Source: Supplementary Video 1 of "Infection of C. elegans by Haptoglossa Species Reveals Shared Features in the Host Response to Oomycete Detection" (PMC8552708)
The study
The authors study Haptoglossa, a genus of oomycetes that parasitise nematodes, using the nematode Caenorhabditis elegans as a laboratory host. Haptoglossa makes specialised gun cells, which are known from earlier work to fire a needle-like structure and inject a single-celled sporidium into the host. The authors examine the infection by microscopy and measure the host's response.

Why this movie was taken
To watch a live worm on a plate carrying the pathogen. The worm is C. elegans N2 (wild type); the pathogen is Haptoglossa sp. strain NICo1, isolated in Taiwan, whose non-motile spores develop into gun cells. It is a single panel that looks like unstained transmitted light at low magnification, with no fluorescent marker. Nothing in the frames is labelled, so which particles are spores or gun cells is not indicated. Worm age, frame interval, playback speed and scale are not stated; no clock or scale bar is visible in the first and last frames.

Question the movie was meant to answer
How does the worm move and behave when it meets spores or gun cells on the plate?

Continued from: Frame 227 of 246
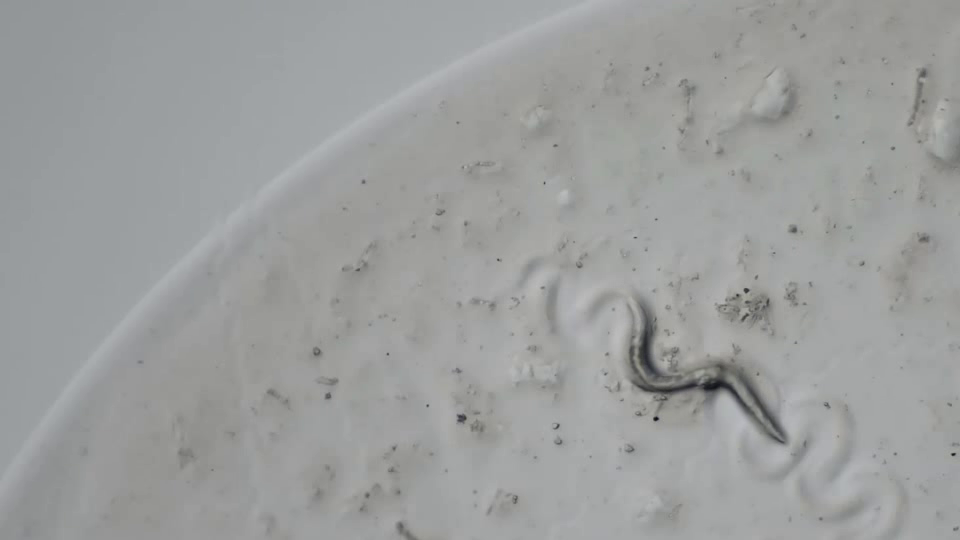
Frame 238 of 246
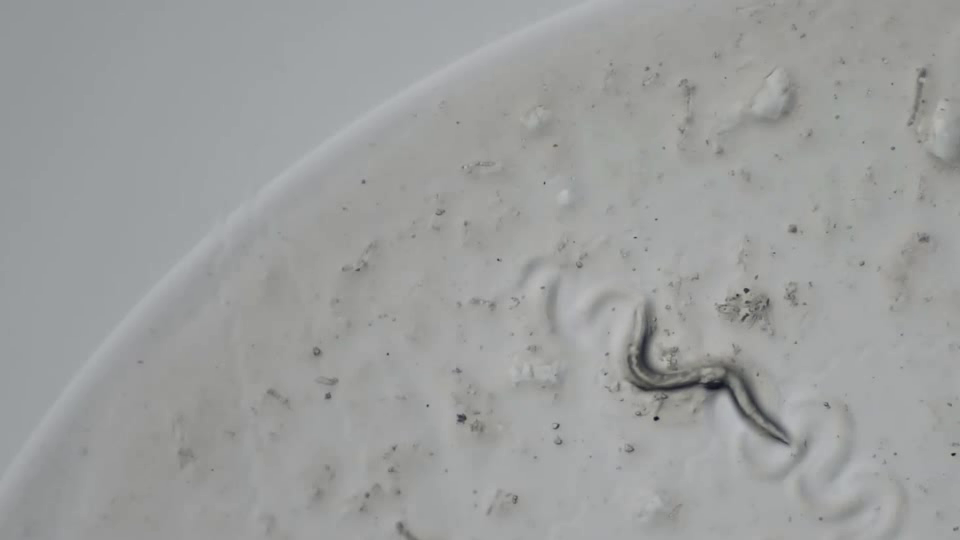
The worm starts a new bend at its rear and keeps backing only slowly. The rear, nearly straight at the start, bows gradually toward the inner side, opposite to the bend just ahead of it at the clump, while the tail tip advances only slightly. The flattening I put down to evened-out tension now looks like the midpoint of a switch from one side to the other. Posterior muscles on one side are probably shortening while the opposite ones relax, which fits a backward wave starting at the tail and suggests that the reversal drive, though slow, has not ended.

The head draws back a little and its tip swings off the groove toward the inside of the first trunk bend. Some of this may come from the neck being drawn into that bend, but leaving the track suggests active head bending too. A similar curl earlier opened again, so this need not begin a turn. Both ends still move in a coordinated way, without visible paralysis.

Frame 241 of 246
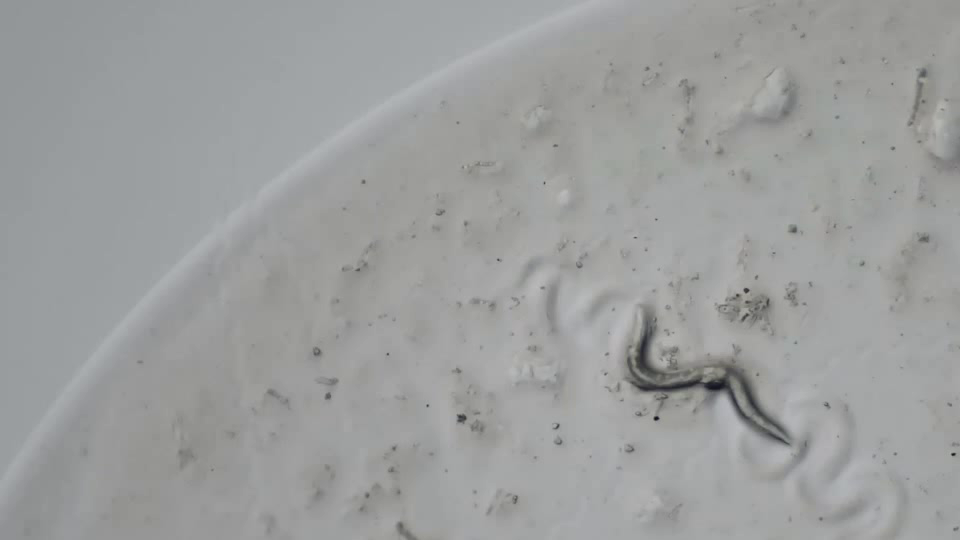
The worm swings its head tip back outward toward the groove it had just left, undoing the slight inward lean from the last step, while the rest of its body barely moves. The tip shifts by less than a head width and draws back only a little. Head muscles on the outer side of the bend are probably shortening again as the inner side relaxes, so the lean now looks more like one side of a small head swing than the start of a turn. The neck has hardly been drawn farther into the bend, which favours active head movement over passive guidance by the path.

The tail advances barely measurably, and the new rear bend deepens slightly at most. Backward drive is therefore weak or between strokes, but this short interval cannot show whether the reversal is ending. The moving head argues against complete paralysis, and no forward run has begun.

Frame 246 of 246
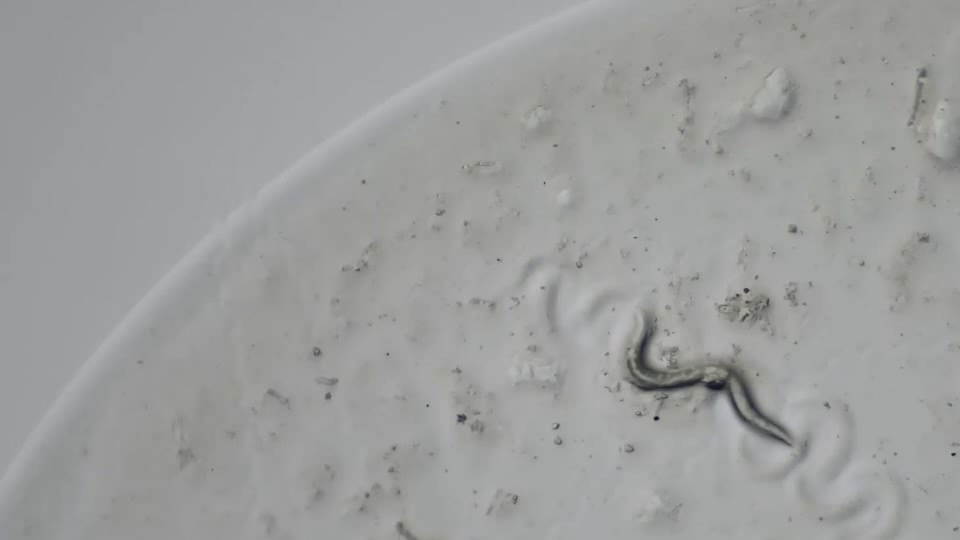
The worm continues the outward head swing while its trunk and tail stay almost still. The head tip leans a little farther toward the empty groove, giving the front a shallow curve opposite to the first trunk bend. Because the neck is hardly drawn backward, outer-side head muscles are probably shortening actively, which strengthens the last note's reading of a head swing. The tail does not measurably advance and the rear bend keeps its shape, so backward drive is weak or between strokes. In *C. elegans*, head motor circuits can keep working while propulsion pauses, but the movie ends before showing whether forward crawling, a turn or more backing follows.

Overall, the worm crawls forward, pushes its nose onto a grain, reverses for a long stretch and ends nearly stationary, its head still moving and a heap of clump material probably stuck to its rear trunk. Coordinated movement persists without complete paralysis. Neither avoidance of Haptoglossa nor injection is demonstrated, because the grains are unidentified and firing cannot be resolved.

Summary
*C. elegans* crawls by contracting its dorsal and ventral body-wall muscles in alternation, so bends pass along the body and push against the surface. Haptoglossa cannot pursue it, so the worm's own crawling must bring about contact. No time scale is given, so times are frame numbers.

From frame 1 to about 104 the worm crawls steadily forward with little slip. Its head bends into a hook that becomes the next half-wave, and its tail draws clear of a grainy clump. From about frame 80 its nose pushes onto a small grain. At about frame 106 it reverses abruptly, at first at least twice as fast as it had crawled. It backs through the clump without a pause. By frame 145 the tail re-enters the old groove, and from then on the clump heaps up against the rear body and is later carried along with it. The trunk slips sideways off its earlier path by about frame 176. The head curls sharply then, but by frame 204 it has opened again without a turn. By frame 227 the rear lies across the old groove, and a new rear bend forms by frame 238. Backing then fades, and from frames 241 to 246 the head swings while trunk and tail are almost still.

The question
This movie answers the question partly. The worm crawls among and over grains without visibly recoiling (frames 1–104), then makes a long, coordinated reversal (about 106 to 240) through the clump. It ends nearly stationary, with its head still moving (frames 241–246). I saw no complete paralysis, omega turn or return to forward crawling. The reversal follows real nose contact: the grain was bent over by the nose and uncovered when it withdrew. The contact had lasted more than twenty frames, however, and *C. elegans* also reverses spontaneously. The grains are unidentified and needle firing cannot be resolved, so neither avoidance, attraction nor injection is shown. One worm without a pathogen-free control cannot settle this.

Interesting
First, the worm switches direction sharply while its nose is on a grain, then backs by roughly three-quarters of a body length against about a third forward on film. Nose touch is known to trigger reversal mainly through ASH (PMC2729924), so this could be a touch or chemical response, or chance. I am confident of the contact and of the difference, but not of the cause. Counting reversals after nose contact with live, killed or no Haptoglossa, in wild-type and ASH-ablated worms, could test it.

Second, a deep head curl forms during steady backing and opens without a turn (frames 157–204), apparently because the body is drawn back through it. The head later moves while propulsion fades (241–246). Head steering and trunk propulsion may be separately controlled here. I am moderately sure of the later episode. Midline tracking with imaging of head and motor neurons could test this.

Third, reversing moves particles with the worm. The clump stays put during forward crawling but heaps up during backing, and material then rides on the rear trunk for about a tenth of a body length. If such material held gun cells, a reversal could prolong their contact with the cuticle. The carrying is clear, but the risk is a guess. Identifying the grains at high magnification and counting injected sporidia against contact time would test it.

